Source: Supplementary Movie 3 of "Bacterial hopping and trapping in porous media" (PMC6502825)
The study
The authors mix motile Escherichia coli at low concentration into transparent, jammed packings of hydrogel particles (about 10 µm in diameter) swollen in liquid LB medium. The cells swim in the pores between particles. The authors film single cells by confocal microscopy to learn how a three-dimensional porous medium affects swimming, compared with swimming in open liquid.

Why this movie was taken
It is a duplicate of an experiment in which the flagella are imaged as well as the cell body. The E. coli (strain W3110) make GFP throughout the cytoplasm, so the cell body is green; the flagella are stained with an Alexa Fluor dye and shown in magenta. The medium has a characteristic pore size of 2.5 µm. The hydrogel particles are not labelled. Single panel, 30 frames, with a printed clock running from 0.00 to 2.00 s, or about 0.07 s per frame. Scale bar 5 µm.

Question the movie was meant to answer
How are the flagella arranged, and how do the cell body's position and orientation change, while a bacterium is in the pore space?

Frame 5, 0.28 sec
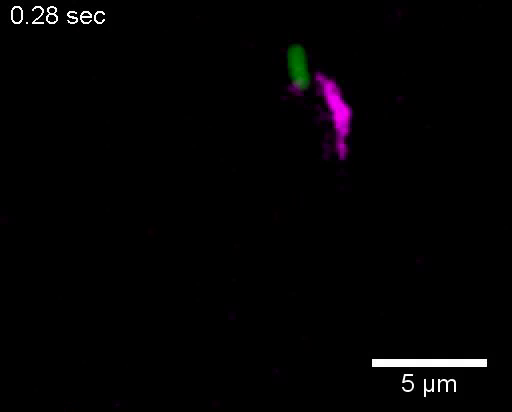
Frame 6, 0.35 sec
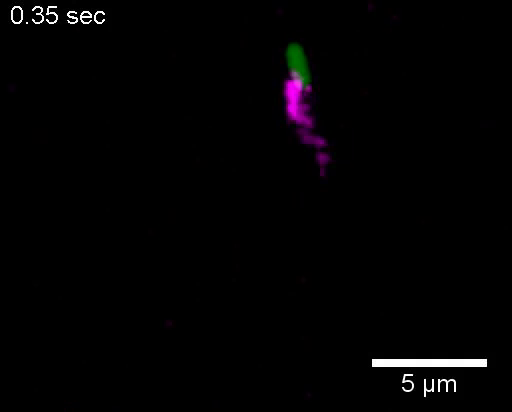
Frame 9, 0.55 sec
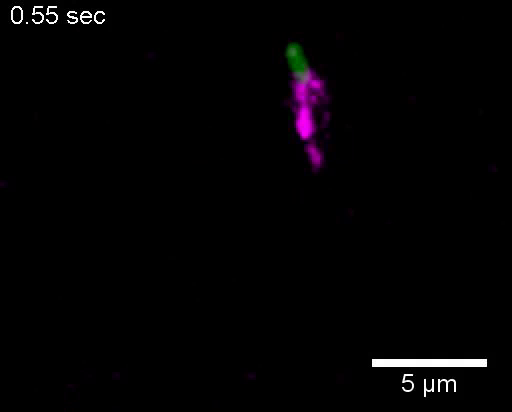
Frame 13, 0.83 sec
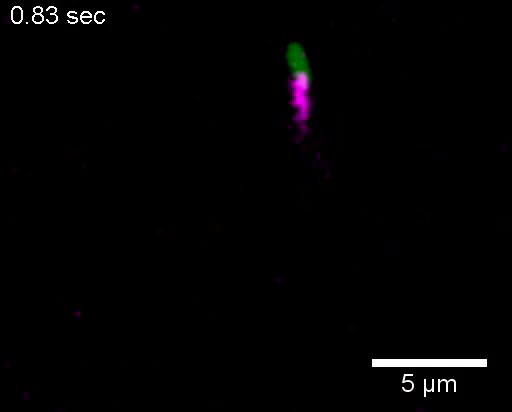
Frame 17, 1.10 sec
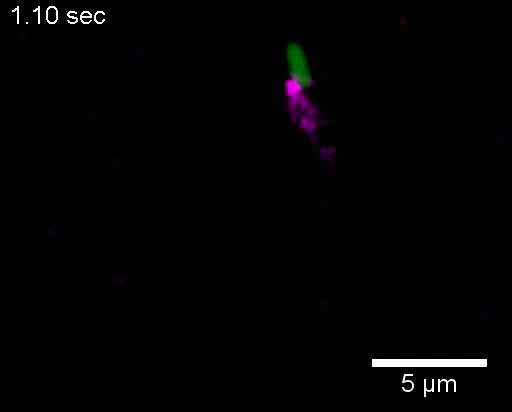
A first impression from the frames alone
Trapping is compatible with a coherent rear bundle, and partial unbundling is not sufficient for escape. Seen: the front pole stays within about 0.1 µm for over 1 s while the tail is repeatedly compact and close to the body axis (about 0.41, 0.83 and 1.24 s) and repeatedly splits into strands up to about 1.3 µm apart (0.62-0.69, 1.03-1.17, 1.38-1.45 s). Almost no filament signal lies beside the front half until 1.52 s. Inference: the halt is not one long tumble. It looks like a cell pushing into a blockage, with several lengthwise splittings that fail and one wider unbundling that coincides with escape. This suggests a threshold in the extent of unbundling rather than its mere occurrence.

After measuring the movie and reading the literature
Loosening its tail does not always free a bacterium
Two E. coli cells stuck in a gel show their flagella splaying without escape, and in one of them the flagella even swung forward and regrouped in a new arrangement while the cell stayed stuck for about eight more seconds, so loosening the tail is not enough and the proposed threshold is not supported.

A swimming E. coli is pushed by flagella bundled behind it. When a cell halts in a porous gel, it may be tumbling, or pushing against something. The source paper chose the second and wrote that the flagella stay bundled until an unbundling lets the cell escape.

First, what failed. A threshold in the extent of unbundling cannot be shown from two cells with one escape each, and the second movie speaks against it. I first thought that a sudden forward shift of flagella marked escape. Tested, it does not: Movie 2 has such a shift at 7.8 s and the cell stays.

The first reader's observation holds in this one cell. For 1.17 s the front pole stays within 0.11 µm of its median position. The flagella lie behind: at most 0.9% of their signal is beside the front half, against 27% at 1.52 s. The tail is compact in some frames (0.65-0.9 µm wide) and two-stranded in others, with strands up to about 1.4 µm apart; frame 17, listed as split, is compact. Whether each split is a real loosening is open. A rolling double tail would look alternately narrow and wide, the splits show no significant memory between frames, moving cells are split too, and signal varies threefold.

That the halt is not one long tumble is well supported and is the paper's own conclusion. Two measures went against a threshold within this movie and the next: the escape frame has a narrow rear tail, 0.68 µm against 1.72 µm in a failed frame, and 60 of 232 trapped frames in Movie 2 have as large a front share as the escape frame here.

That unbundling is not sufficient gains support from Movie 2. At 7.8 s its flagella swing past the front pole, with 37% of the signal in the foremost 0.8 µm, against at most 17% in the other trapped frames outside that episode. Within four to five frames they regroup behind, and the tail then stays longer, 2.35 against 1.29 µm. The cell remains trapped about 8 s more. So a cell described as bundled for about 16 s appears to unbundle and re-bundle midway; Fig. 3d shows no frame from that gap.

The kind is known: of motor switches in liquid crystal, 67 of 146 reversed the filament and 14 were incomplete; jammed swarm cells pivot on a pinned head. New here is one failed rearrangement in a trapped multi-flagellated cell. Seen: the shapes. Untested: obstruction, motor switching, and why one rearrangement frees the cell and another does not. Many traps in fast volumetric imaging would decide.

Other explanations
1) CHANGE OF VIEW explains most Movie 3 splits (0.45). For: body roll of about 10 Hz in runs is undersampled; split state has no significant memory (lag-1 p = 0.29; best autocorrelation p = 0.33 and 0.85); moving frames are split too. Against: no roll period shown in 18 frames. For Movie 2 frame 114 this rival is weak (0.15): the foremost share is twice any other trapped frame, and the tail stays about 1 µm longer afterwards. 2) LINE SCAN OR FOCUS (0.2 for Movie 3): signal varies 3.4-fold and nearly vanishes in frames 24, 26, 30; against, split strands last over frames 10-12 and 21-22. 3) MOTOR SWITCHES THAT FAIL to reorient the body (0.4): fits liquid-crystal data; filament handedness not readable. 4) THRESHOLD IN EXTENT OR POSITION (0.12): for, forward filament before both escapes; against, the forward event at 7.8 s in Movie 2, and a narrow rear tail (0.68 µm) in escape frame 23 against 1.72 µm in failed frame 10. 5) ONE LONG TUMBLE (0.08): against, steady axis and compact tail. 6) ADHESION of the pole (0.1): cannot be excluded.

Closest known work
PMC5703839 (opened), nearest: cells stuck in agar escape mainly on CCW-to-CW switches (84 of 86 escapes); in liquid crystal only 67 of 146 switches reversed the filament, 14 were incomplete, 65 continued, so switching is necessary but not sufficient. Differs: mainly single-flagellated Salmonella; failures counted in liquid crystal. PMC7326100 (opened): jammed swarming E. coli loosen the bundle, pivot on the pinned head and leave; differs in swarm, non-switching mutant, and no failed rearrangement in the passages read. PMC6502825 (source, opened): same cells; reports only the successful unbundling. PMC3917375 (opened in part): one CW flagellum can cause a tumble, but a strict veto fails; no obstacle. PMC12205082 (opened in part): P. putida in agar, active turns for trap escape inferred; polar tuft. PMC3747275 (abstract only): simulated slippage before unbundling. LEFT AS NEW: a multi-flagellated E. coli in a 3D gel pore that unbundles, re-bundles in a lasting new arrangement and stays trapped (1 cell, 1 event), with weaker rear splitting in a second cell.

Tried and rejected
My first version said that a sudden forward shift of flagella precedes escape and is what sets it apart. I had not tested this; the test went against it: frame 114 of Movie 2 has such a shift without escape. Jumps of at least 0.19 in front share occur in 5 trapped frames there (4, 12, 26, 74, 114), against 234 and 235 at escape. Static front share rejected: 60 of 232 trapped frames reach 0.265. Rear-tail width rejected: escape frame 23 is narrow. Only a steep two-frame rise still separates escape (at least 0.3 at escape, at most 0.296 in the trap): too close and post hoc to count. Body-roll period rejected (p = 0.33). Brightness as cause of splits: r = 0.25. The frame 114 event was also found after looking, not predicted. PMC1855780 was not open.

